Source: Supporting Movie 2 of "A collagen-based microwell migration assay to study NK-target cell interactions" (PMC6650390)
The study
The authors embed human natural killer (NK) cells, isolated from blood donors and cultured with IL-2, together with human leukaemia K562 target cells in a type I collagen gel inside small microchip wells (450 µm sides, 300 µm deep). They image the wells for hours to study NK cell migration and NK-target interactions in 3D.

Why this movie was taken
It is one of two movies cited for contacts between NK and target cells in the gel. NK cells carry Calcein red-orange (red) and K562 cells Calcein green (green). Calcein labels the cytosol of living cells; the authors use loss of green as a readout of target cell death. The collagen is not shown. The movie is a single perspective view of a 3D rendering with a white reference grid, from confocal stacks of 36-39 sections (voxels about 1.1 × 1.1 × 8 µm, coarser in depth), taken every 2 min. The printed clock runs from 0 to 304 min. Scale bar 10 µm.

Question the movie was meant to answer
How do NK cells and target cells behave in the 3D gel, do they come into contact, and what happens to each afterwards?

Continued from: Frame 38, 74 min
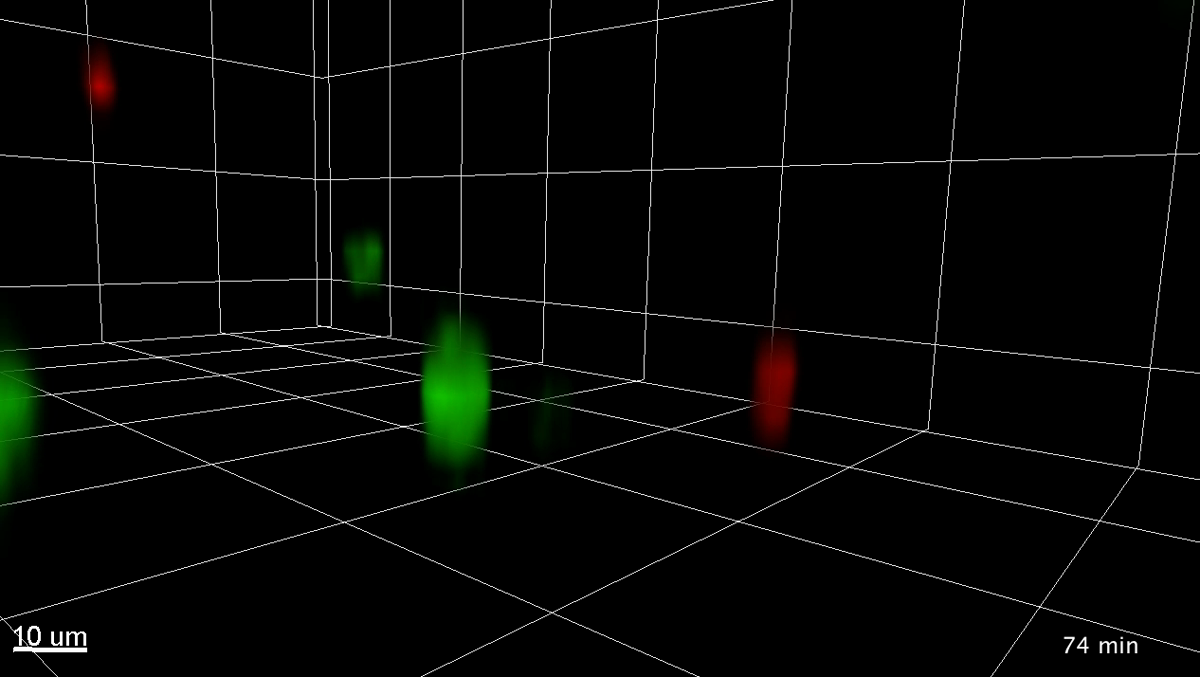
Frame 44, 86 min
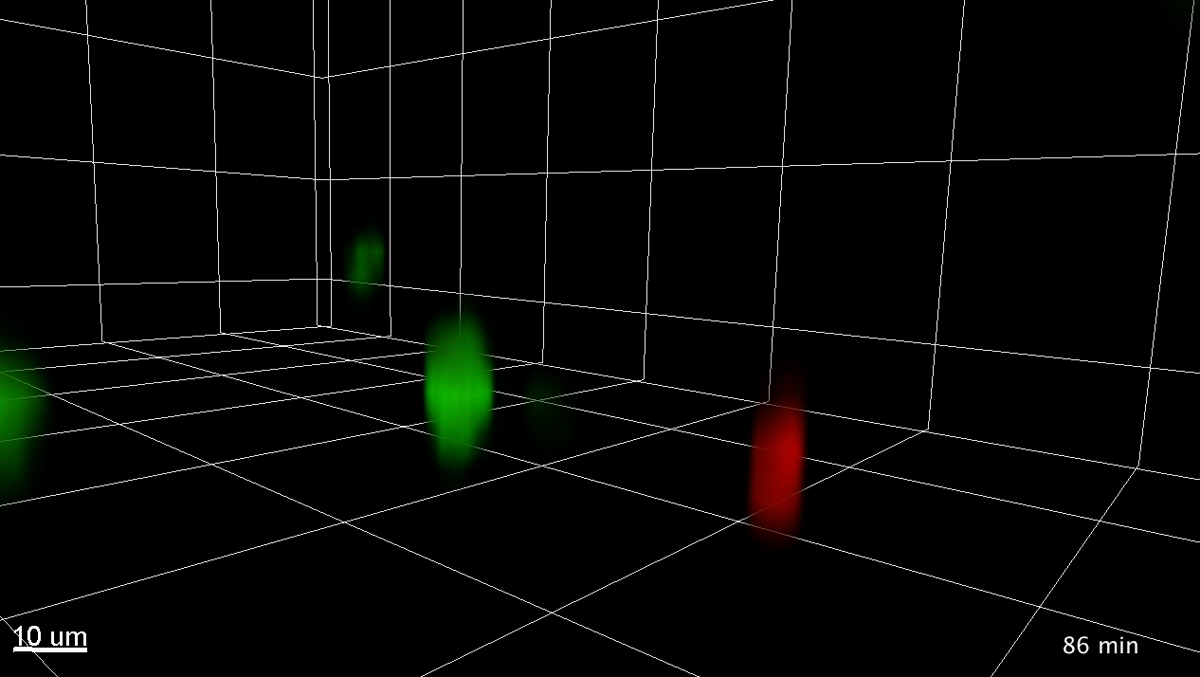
The two NK cells go separate ways, still without engaging a target. The distant one resumes a persistent run: it tilts at 76 min, then climbs steadily out of view by 84 min, so its earlier turn back was only a brief pause. Its fate can no longer be followed here, and its former K562 neighbour is left alone.

The nearer NK cell travels lower in the gel, or toward the viewer, by roughly a cell length, with little net approach to the central K562 cell. Its cytosol gathers in its lower end at 76 min and the body follows by 78 to 80 min. It then extends a dim lower lobe on the target-facing side at 82 min, which fills by 86 min while the upper end trails. This fits another protrude-and-fill cycle, probably with rear contraction driving cytosol forward.

The weakly labelled K562 cell is slimmer and somewhat dimmer by 86 min. It has narrowed before and still holds calcein, so reshaping is likelier than lysis, although slow delayed damage remains possible. The other targets persist.

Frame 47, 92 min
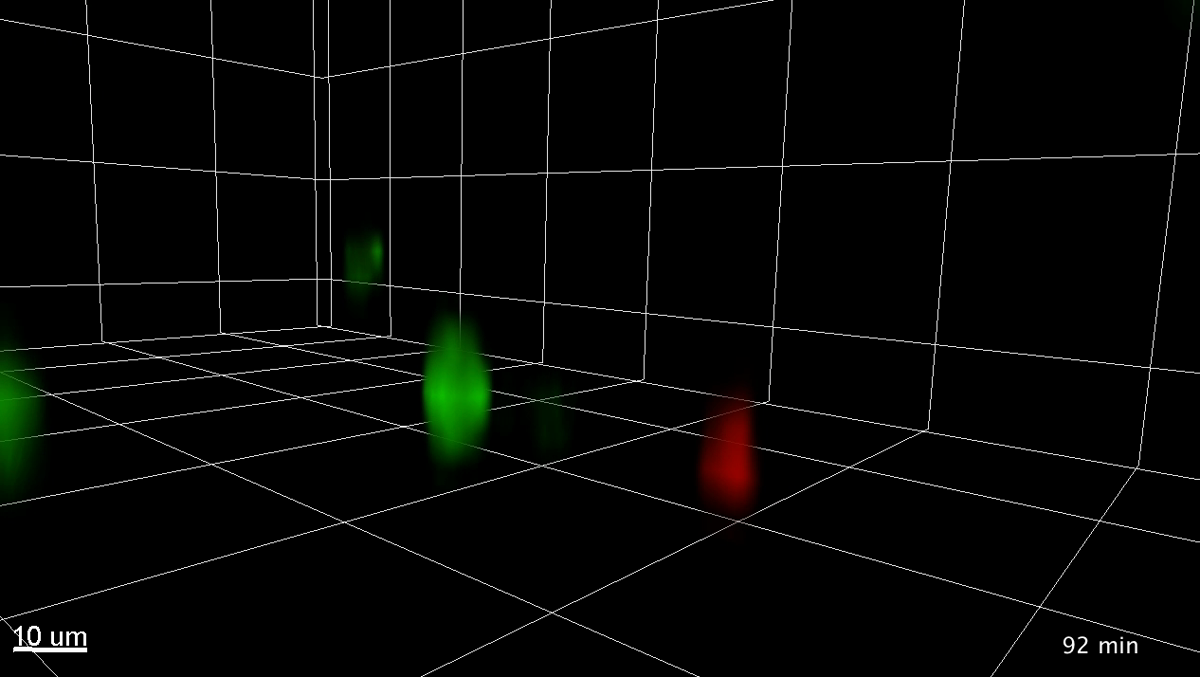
The nearer NK cell turns its search toward the faint calcein body and the central K562 cell, making one of its clearer advances on that side. At 88 min it hesitates, its lower end spreading slightly away from the targets. By 90 min it has drawn in its upper end and gathered its cytosol low on the target-facing side, and by 92 min the whole body has moved several micrometres that way, with a broad base and a narrower upper end. This probably reflects actin rebuilding a front on that side, while rear contraction pulls the body in. The dimming at 90 min largely reverses, so it fits reshaping better than dye leakage. A clear gap remains, and earlier approaches failed, so this is not yet evidence of target sensing.

The weakly labelled K562 cell keeps its calcein, now more concentrated in one upper corner. This could be reshaping or early blebbing, but not membrane failure. The other targets are unchanged.

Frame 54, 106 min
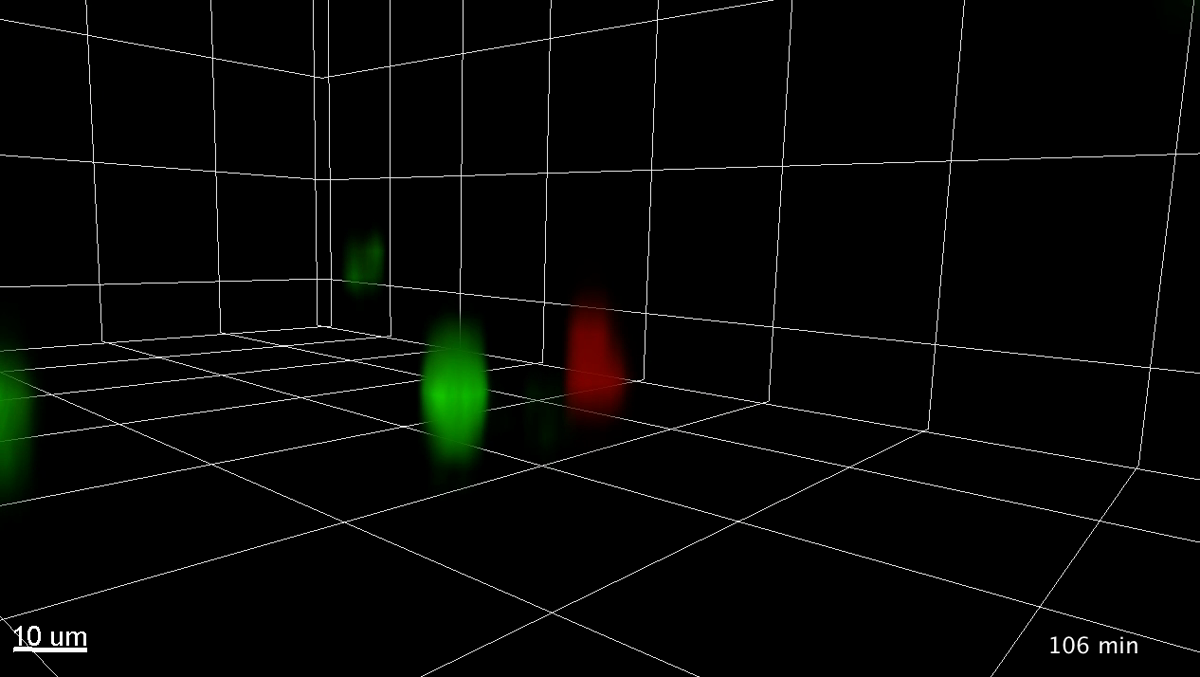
The nearer NK cell makes its longest sustained run yet toward the side of the faint calcein body and the central K562 cell, closing on them by roughly 19 µm in this view. It starts slowly: by 94 min it has drawn into a slim, bright spindle and risen slightly, then it makes almost no lateral headway until 98 min. From 100 min it advances at every step, covering about 16 µm in 8 min, rounded at 100 to 104 min and upright with a wide base by 106 min. Probably one actin-driven front now persists instead of competing with others, with rear contraction pushing the body along. Target attraction is one explanation, but an easy path through the mesh or a chance persistent run would look the same.

Its leading edge now appears beside the faint body, but this is not a touch: in the companion view from above (Supporting Movie 3), which follows the same cells, it is still about 18 µm from that body and 27 µm from the central K562 cell, and its last step is sideways. The central target keeps its dye. The weakly labelled target's bright corner has evened into two patches, so my suggestion of early blebbing is weaker.

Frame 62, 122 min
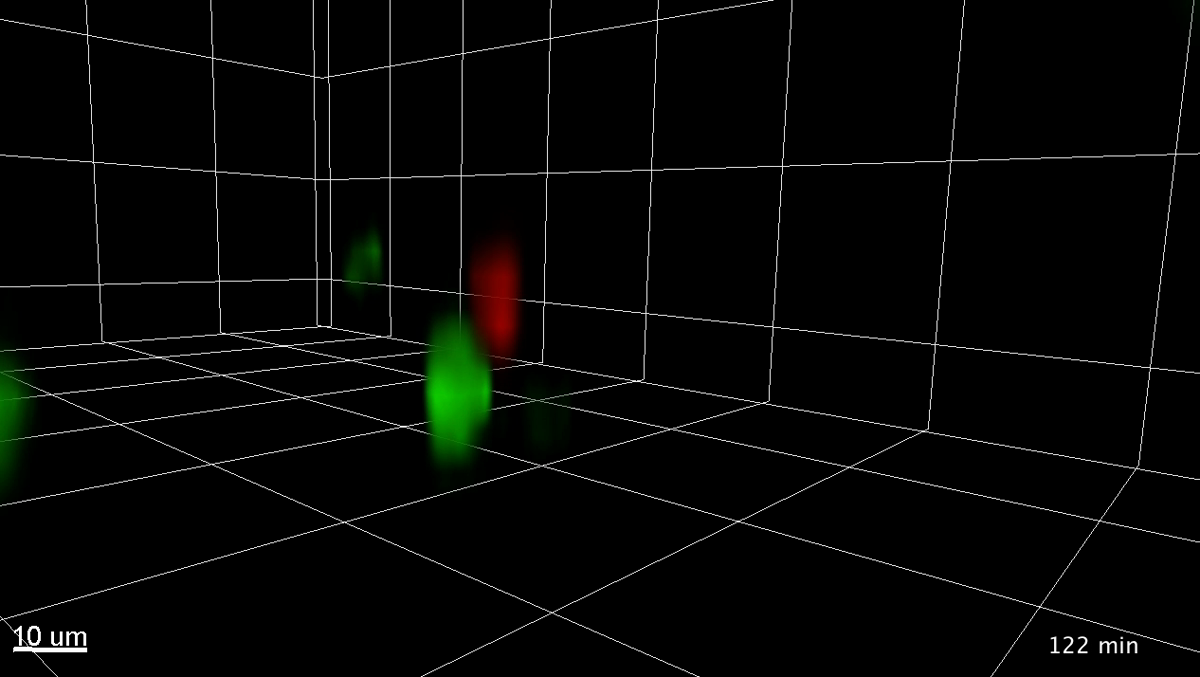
The nearer NK cell closes on the central K562 cell but has not reached it by 122 min, although the two already overlap in this view. It first stalls and rises until 112 min, passing in front of the faint calcein body, then runs toward the central target from 114 min, widening across its direction of travel by 116 min. From 118 min its outline meets the target's upper flank, and by 122 min it stands upright with its lower end on the target's shoulder. That overlap is in depth: in the companion view from above (Supporting Movie 3), which follows the same cells, a gap of about 14 µm separates them at 118 min and about 10 µm at 122 min. The faint body also stays at least 10 µm away throughout, so it was not touched.

The K562 cell's smooth oval outline becomes lopsided at 122 min, with a bulge and bright rim just below the NK cell. With the killer still that far off, this is more likely the target's own cortical reshaping, or an edge partly masked by the nearer cell, than deformation by a synapse. The target retains its calcein, so its membrane is intact by this readout. The sustained approach is compatible with attraction, but a chance encounter remains possible.

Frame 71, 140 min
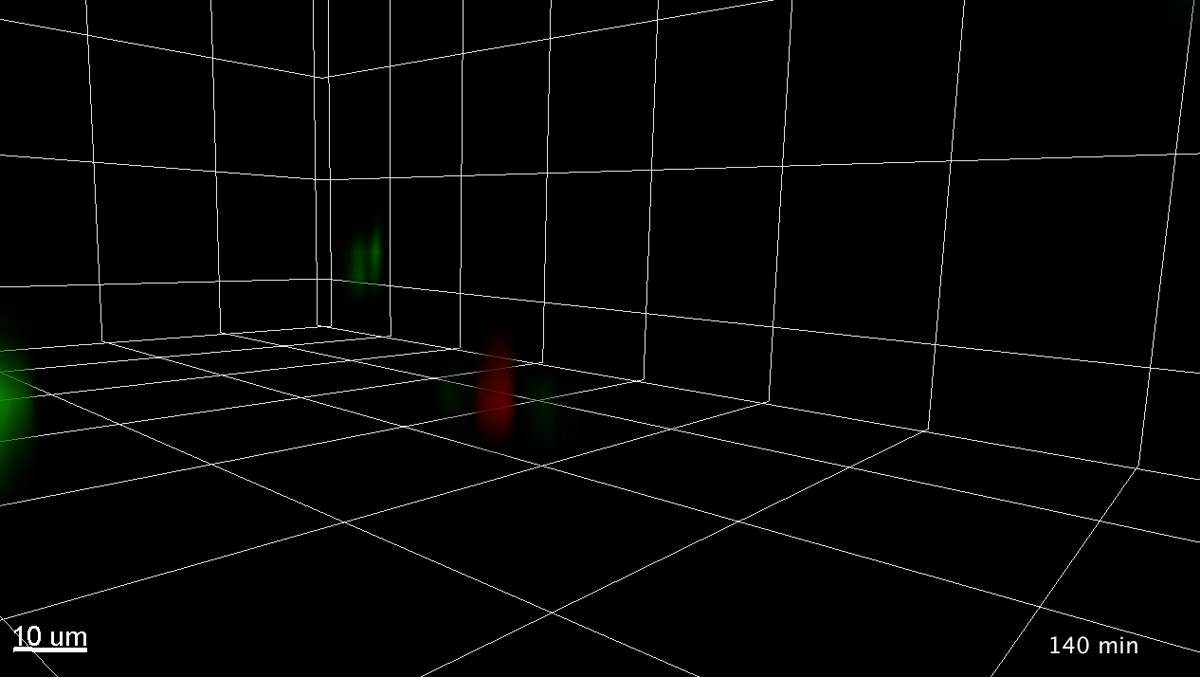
The central K562 cell loses almost all its calcein between 138 and 140 min, the first clear sign of target death here. It is bright at every time point up to 138 min, and one 2-min step later about 97% of its remaining signal is gone. Slow fading had taken roughly 40% since the start, but the other targets keep their dye through this step, so bleaching is unlikely, and so is departure of a cell that had stayed put for two hours. So fast a loss fits membrane rupture, probably after perforin and granzyme delivery by the NK cell. In other work, about 30% of NK kills showed such a fast drop, with swelling and bursting rather than blebbing (PMC2980494).

The NK cell reaches its target only shortly before. In the companion view from above (Supporting Movie 3), it closes the last few micrometres by 128 min, when it also overlaps the target's upper flank here. It then stays at the junction between the target and the faint body, sliding down beside the target by 136 min with at most a narrow gap, and at 138 min it lies flush against the target's side in both views. Contact or near-contact thus precedes lysis by about 10 min, and the hit could fall anywhere within it. By 140 min the killer is dimmer but still beside the remnant; that dimming may be reshaping, as before. The remnant resembles the faint calcein body, making it likelier that this was an already damaged cell.

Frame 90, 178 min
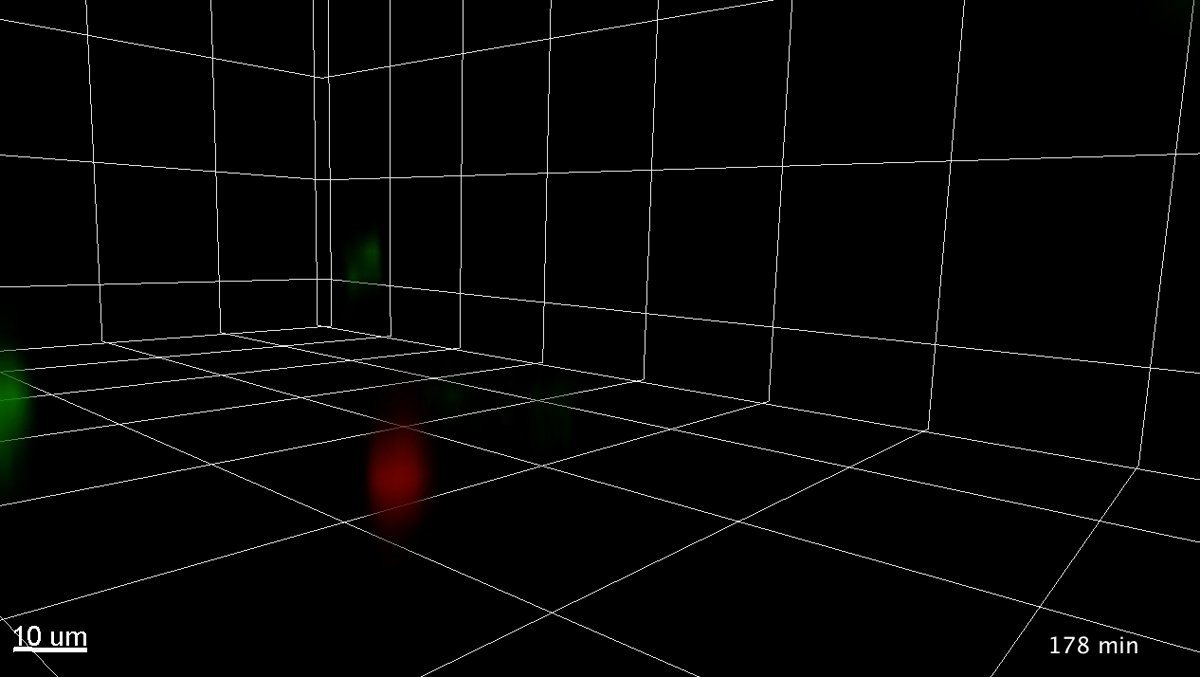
The NK cell leaves its presumed victim promptly and resumes searching, so it evidently survived the encounter. Here it seems to stay by the dead target's remains until about 146 min, but in the companion view from above (Supporting Movie 3) it has already pulled back by about 2 µm at 142 min and 10 µm at 144 min, moving toward the viewer. Its later overlap with the faint calcein body at 148 to 152 min is therefore only in depth. By 152 min its own calcein is bright again, so the dimming at 140 min was reshaping, not leakage. It crosses in front of the remnant with a fast step by 160 min and goes further by 166 min, when it has a broad base and a narrow upper end. After that it stalls and by 178 min has compacted and drifted slightly back.

The central K562 cell never regains its dye over 38 min, which supports lasting membrane failure. Prompt detachment fits other work in which IL-2-activated NK cells hit several targets in series (PMC1828617), but no second contact is seen. The NK cell now appears on the side of the K562 cell at the edge of the view, still far off; that target and the distant, weakly labelled one keep their calcein.

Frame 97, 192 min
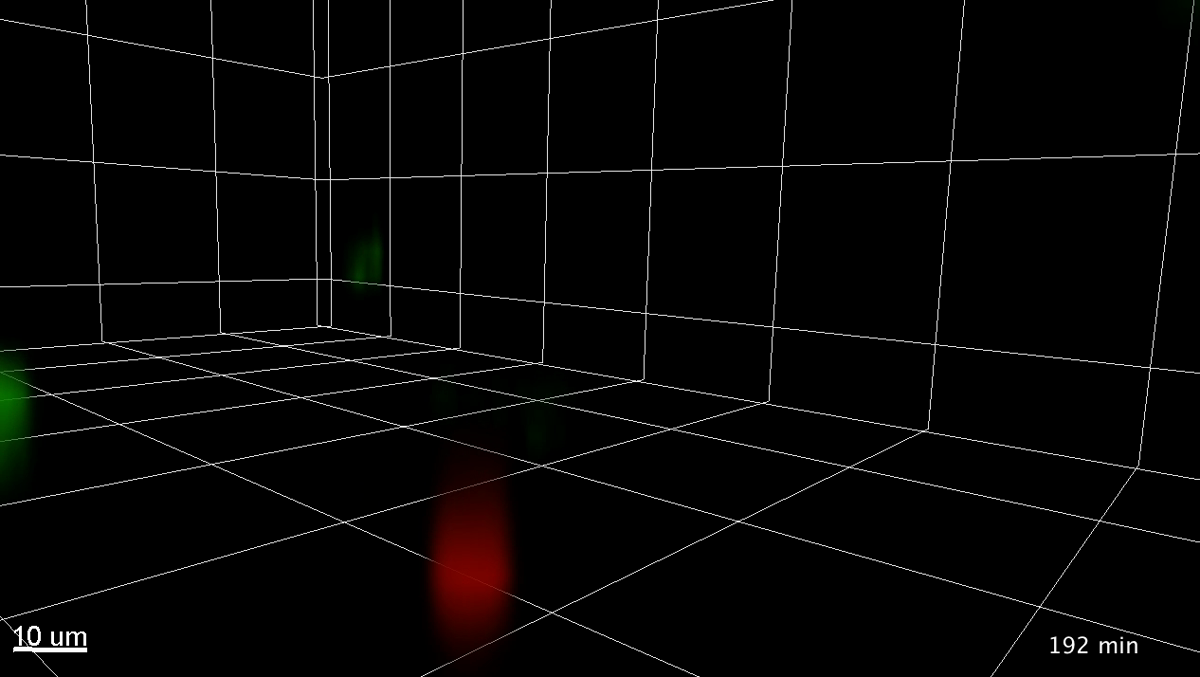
The NK cell turns away from the surviving K562 cell at the edge of the view and travels lower in the gel, or toward the viewer, so its position after the kill was not the start of a second attack. It moves slowly at first, elongating at 180 min and then shortening and sinking slightly by 182 min. A small bulge appears at 184 min on the side away from that target. By 188 min it has become a broad, dim lobe beside the brighter bulk, and the body then follows, with its cytosol gathered in a wide base by 192 min. This is another protrude-and-fill cycle, probably actin opening a front and rear contraction filling it. Its dimming at 190 min reverses, so the killer's own membrane appears intact.

The central K562 cell's remnant flickers at the detection limit, as it has since lysis, with no recovery of dye and no clear further decline; a little calcein is probably held in the debris. The faint body persists. The distant, weakly labelled target only reshapes, and the edge target stays bright, so no second lysis is visible.

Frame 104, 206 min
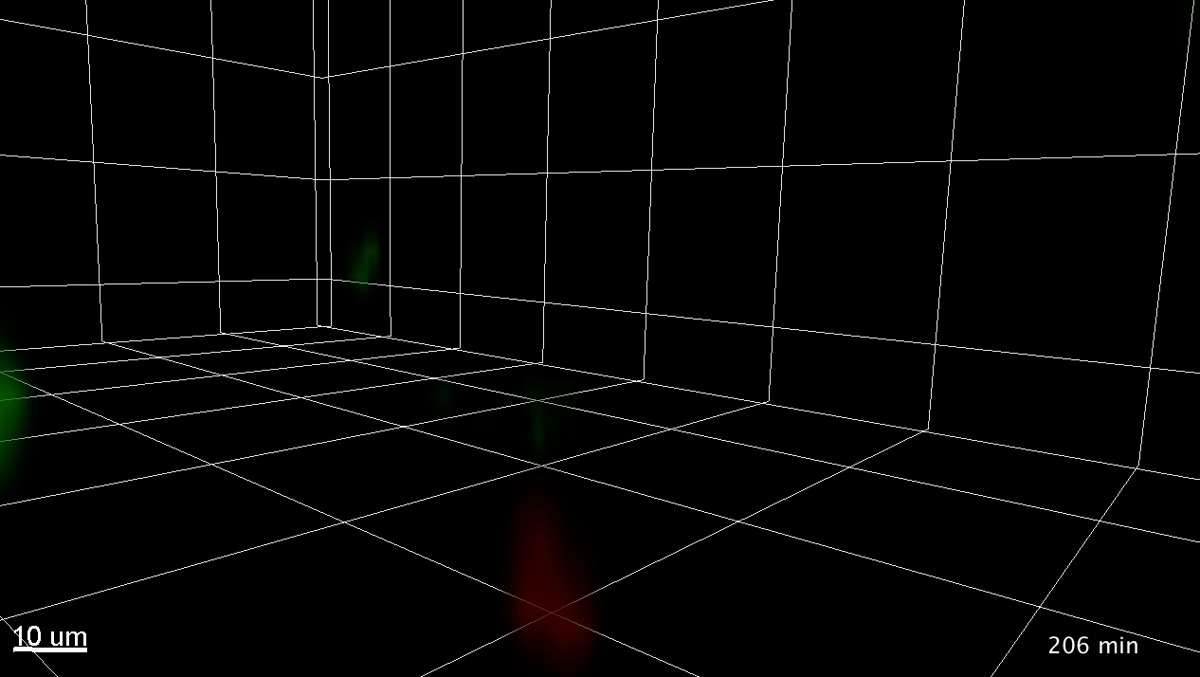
The NK cell keeps searching away from the surviving K562 cells, then abruptly changes direction. It sinks further, or comes toward the viewer, while crossing away from the edge target, and from 194 min its lower end runs off the bottom of the view, so only part of the cell is seen. A dim shoulder appears on its advancing side at 194 min and the body follows by 200 min. At 202 min the visible cytosol is split between two lobes, and by 204 min the outer one holds more dye, yet by 206 min the cell has swung back by about 10 µm, with a slim upper end and a broad base. Possibly two actin fronts competed and the outer one lost its grip or met a tight pore, letting rear contraction pull the cell back. Its calcein looks dimmer than at 192 min, but with part of the cell out of view this says little about leakage.

The central K562 remnant keeps flickering at the detection limit. The edge and distant targets retain calcein.

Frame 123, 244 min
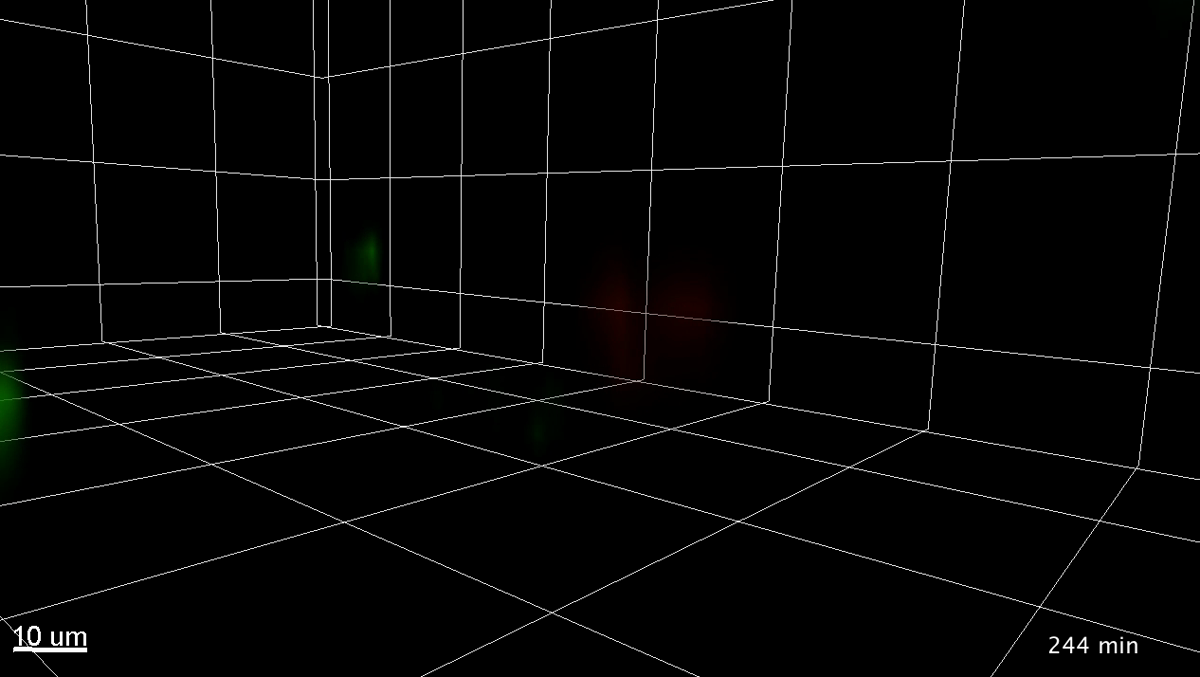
The NK cell makes a long climb back into the gel, or away from the viewer, very roughly 35-40 µm on the view's scale, so the swing at 206 min began a real reversal. It rises quickly to just below the faint calcein body by 212 min, nearly stalls until 218 min, overlaps that body in this view at 220 to 222 min, then sidesteps it by 224 min and keeps climbing. This is a passage in front, not a touch: in the companion view from above (Supporting Movie 3) about 40 µm separates them, so it says nothing about whether the killer would recognise that body. The NK cell's calcein is bright again by 226 min, so leakage did not explain the earlier dimming.

It then stretches into two joined lobes at 238 min, draws together at 240 min and splits its dye again at 242 min, and by 244 min two dim patches are separated by a dark gap. Probably one cell is straddling collagen fibres with competing fronts, joined by a bridge too thin to detect; division or a second NK cell remains possible. The edge and distant K562 cells keep their calcein, so no second kill is visible.

